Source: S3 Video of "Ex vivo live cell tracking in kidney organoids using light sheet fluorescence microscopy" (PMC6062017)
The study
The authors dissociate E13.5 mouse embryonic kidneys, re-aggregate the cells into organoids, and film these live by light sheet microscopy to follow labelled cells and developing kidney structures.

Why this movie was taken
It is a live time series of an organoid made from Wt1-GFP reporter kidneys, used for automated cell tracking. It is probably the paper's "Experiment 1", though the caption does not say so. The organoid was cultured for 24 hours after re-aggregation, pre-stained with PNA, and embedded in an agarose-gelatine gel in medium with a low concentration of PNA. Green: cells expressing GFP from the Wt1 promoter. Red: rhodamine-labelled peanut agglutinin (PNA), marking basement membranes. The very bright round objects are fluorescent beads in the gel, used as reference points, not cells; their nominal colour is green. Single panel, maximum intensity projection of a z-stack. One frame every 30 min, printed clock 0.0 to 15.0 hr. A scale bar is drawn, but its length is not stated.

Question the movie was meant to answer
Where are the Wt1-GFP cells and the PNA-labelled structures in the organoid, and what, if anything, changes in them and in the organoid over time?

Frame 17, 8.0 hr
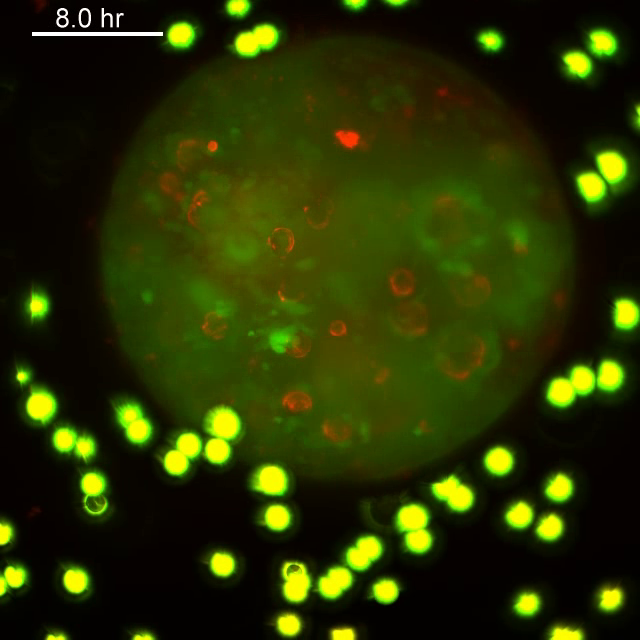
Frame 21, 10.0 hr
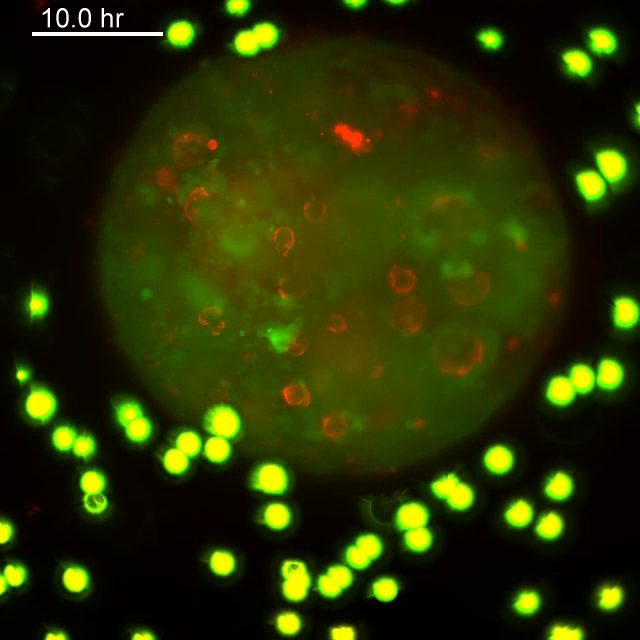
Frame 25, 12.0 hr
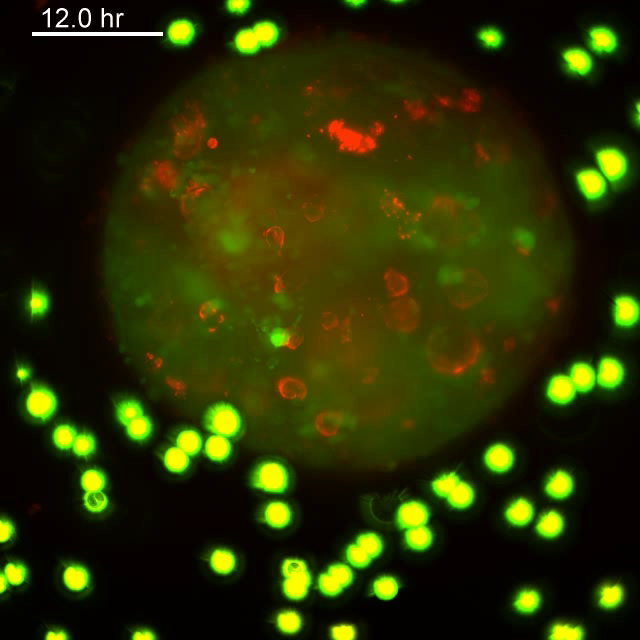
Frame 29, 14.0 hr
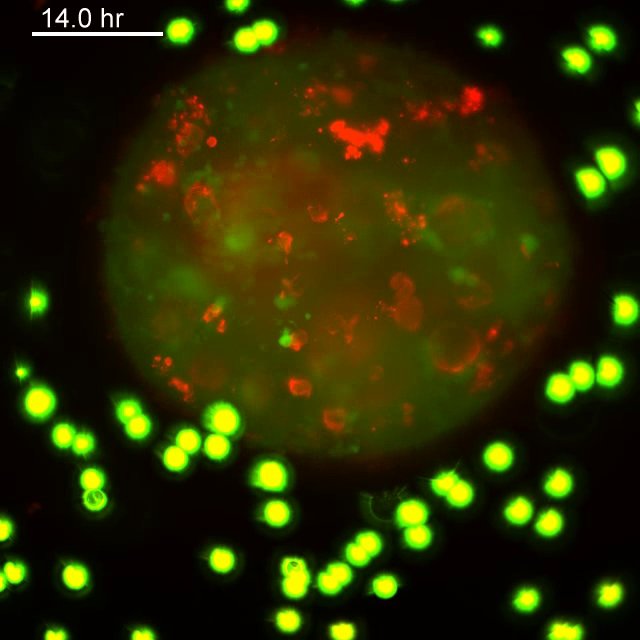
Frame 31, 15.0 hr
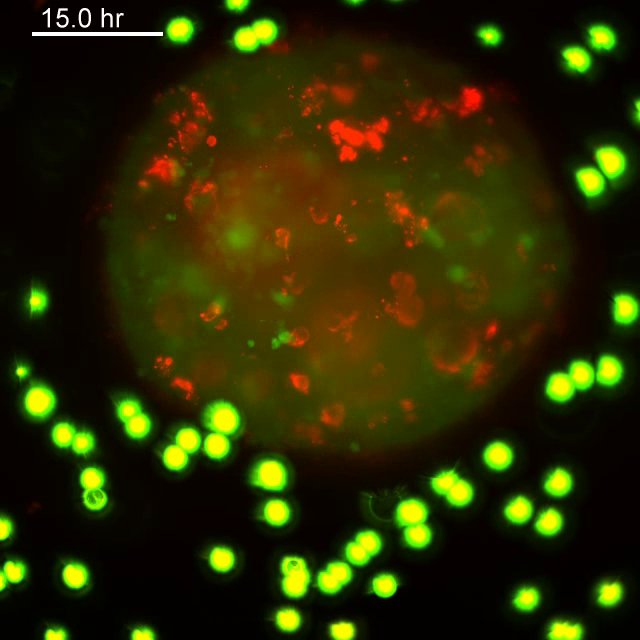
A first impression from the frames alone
Two Wt1-GFP bodies approach a PNA-ringed epithelium and then fare differently. Frames: a faint Wt1-GFP band resolves by 8 hr into two bodies. Per the notes, the nearer moves from about 16 to 8 µm from the ring's centre by 14 hr, and the pair closes from about 14 to 8 µm between 10 and 12 hr. They brighten or hold while the surrounding GFP dims. By 15 hr the one within the outline has faded, and the one at the rim is still bright. Established: nephron progenitors in explants are motile and normally lie outside the ureteric basement membrane. Inference: possible choices are progenitors attaching to an epithelium, a cell being taken into it, engulfment of a dying cell, or passage above or below it in depth. Loss of GFP only in the body inside the outline would fit incorporation with reporter loss, or clearance.

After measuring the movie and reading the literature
Green cells touch a kidney tubule; one shrinks
In one event in a living mini-kidney, two touching green bodies settle on the edge of a small ring-shaped tubule and the part overlapping the ring shrinks to a faint scrap while the rest stays bright, but green bodies are lost just as often away from such rings, and the flattened picture cannot show whether anything entered the tubule.

What cannot be tested comes first. Only a projection is available, with no depth, death dye or membrane label, so entry, death and the identity of the bodies are untested. One countable test went against a ring-specific cause: of green bodies present at 8 h, those lost or more than halved by 15 h were 5 of 8 near PNA and 11 of 16 away from it in S3, and 5 of 15 and 1 of 6 in S5. That automatic tracker cannot separate the focal pair, so it is a rough test.

The observation itself holds, as one event. The authors' S4 Video enlarges the same ring and pair. A green band between the Wt1-GFP collar and the ring becomes a dumbbell by 8 h. The nearer lobe goes from 15 to 8 um from the ring centroid by 14 h and lies inside the projected outline from 12 h; the farther lobe stays outside. The distances are ring-relative, so translation cannot cause them. Pair separation falls only from about 14 to 10 um, then rises again. Between 10 and 15 h the near lobe loses 70-91% of its signal over six analysis settings while the far lobe gains 36-42%. Background green falls only from 71 to 55 from 8 to 15 h, and the paper's S8 Fig shows a similarly mild decline.

The lobes form a single block at 11-11.5 h, and the combined signal does not fall from 11 to 15 h. Redistribution within one cell, or overlapping cells, would also give that. In Experiment 2 a green body overlaps a PNA object, reappears beside it, overlaps again and vanishes: overlap is not entry. The culture is also deteriorating: PNA-bright clumps multiply, the ring folds, and the authors report Wt1-GFP cell number halved by 14 h, death of these cells and a later infection.

The best reading is ordinary: motile progenitors contacting an epithelium, as filmed in explants, with one body or lobe shrinking during general cell loss, probably by death (about 45%). Depth overlap with retraction is close behind (about 35%). Engulfment (6%) and live incorporation (4%) lack evidence.

The source shows the event and captions it as cells migrating 'within and around' tubules, while its text calls interiors entirely devoid of Wt1-GFP cells. What it leaves out is only the measured separate fates of one pair.

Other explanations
1. Overlap in depth plus retraction or redistribution (about 35%). The lobes are one cell or two overlapping cells. FOR: band, dumbbell, block, large-plus-small; combined signal at 15 h is 1.07-1.77 of that at 11 h; cap cells attach to tips and retract feet (PMC6281319). AGAINST: the remnant separates from the far body (15.1 um at 14.5 h); combined signal is 0.73-0.83 of the 10 h value; unrelated objects also gain contrast.
2. Death with engulfment by the epithelium, needing true entry (about 6%). FOR: remnant within the outline, under a PNA arc. AGAINST: no enrichment of loss near PNA; no depth; PNA peaks (about 5 um) do not coincide with the green valley (about 10 um); overlap without entry is seen in S5.
3. Live incorporation with reporter loss (about 4%). FOR: S4 caption says 'within and around'. AGAINST: the body shrinks as well as dims; paper text says interiors stayed void. S6 Fig labels renal vesicles as GFP-positive, so joining a nephron epithelium would not be expected to switch GFP off at once; the ring's type is unknown.
4. Division at 6-8 h making the pair (possible origin, not the fate); slow, no mitotic rounding seen.
5. Drift, bleaching, scaling or duplicate frames (about 5%). Ring-relative distances, modest dimming and no identical frames speak against it. S8 Fig shows the Experiment 1 median falling from about 41 to 30, again too small for a 70-90% loss (read by eye).

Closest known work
Nearest opened: PMC6062017 (source; passages, end section, Figs 4, 5, S6, S7, S8): same event as S4 Video. Left as new: only the measured separate fates of one pair.
PMC6281319 (passages opened): nephron progenitors attached to ureteric tips, detaching to divide, reattaching, retracting feet; death is a scored category. Differs: intact explants, membrane label; no body shrinking inside an outline in the passages read.
PMC5018081 (passages opened): tracked cap mesenchyme cells with attachment to the tip; notes attachment may be obscured above or below the tip. Intact kidney, no uptake.
PMC6363379 (passages opened): Wnt4-lineage progenitors return to the cap and contribute to several nephrons. No entry-and-loss event in the passages read.
PMC13522565 (abstract only): zebrafish epithelia engulf apoptotic cells. Analogous to the engulfment rival.
PMC4760680 (abstract only): progenitor movement within the ureteric bud.

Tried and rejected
Loss linked to PNA contact: tested over 24 bodies in S3 and 21 in S5, no association; the tracker cannot resolve the focal pair. Drift: beads move about 18 px vertically; handled by ring-relative distances. Red-channel phase correlation was unstable and not used. Two-Gaussian amplitudes hit width limits, so fates come from a mask sum split by nearest body, checked over six settings. A PNA boundary between the bodies: peaks do not align with the green valley. Chance overlap: a random point lies within about 9 um of a bright green peak 6-8% of the time; at least three of nine hand-picked rings (focal, B, G) show green at the rim or inside at some time, not a fair test. Ring B loses its green patches between 7 and 8 h (DoG 15.5 to 5.3), also hand-picked.

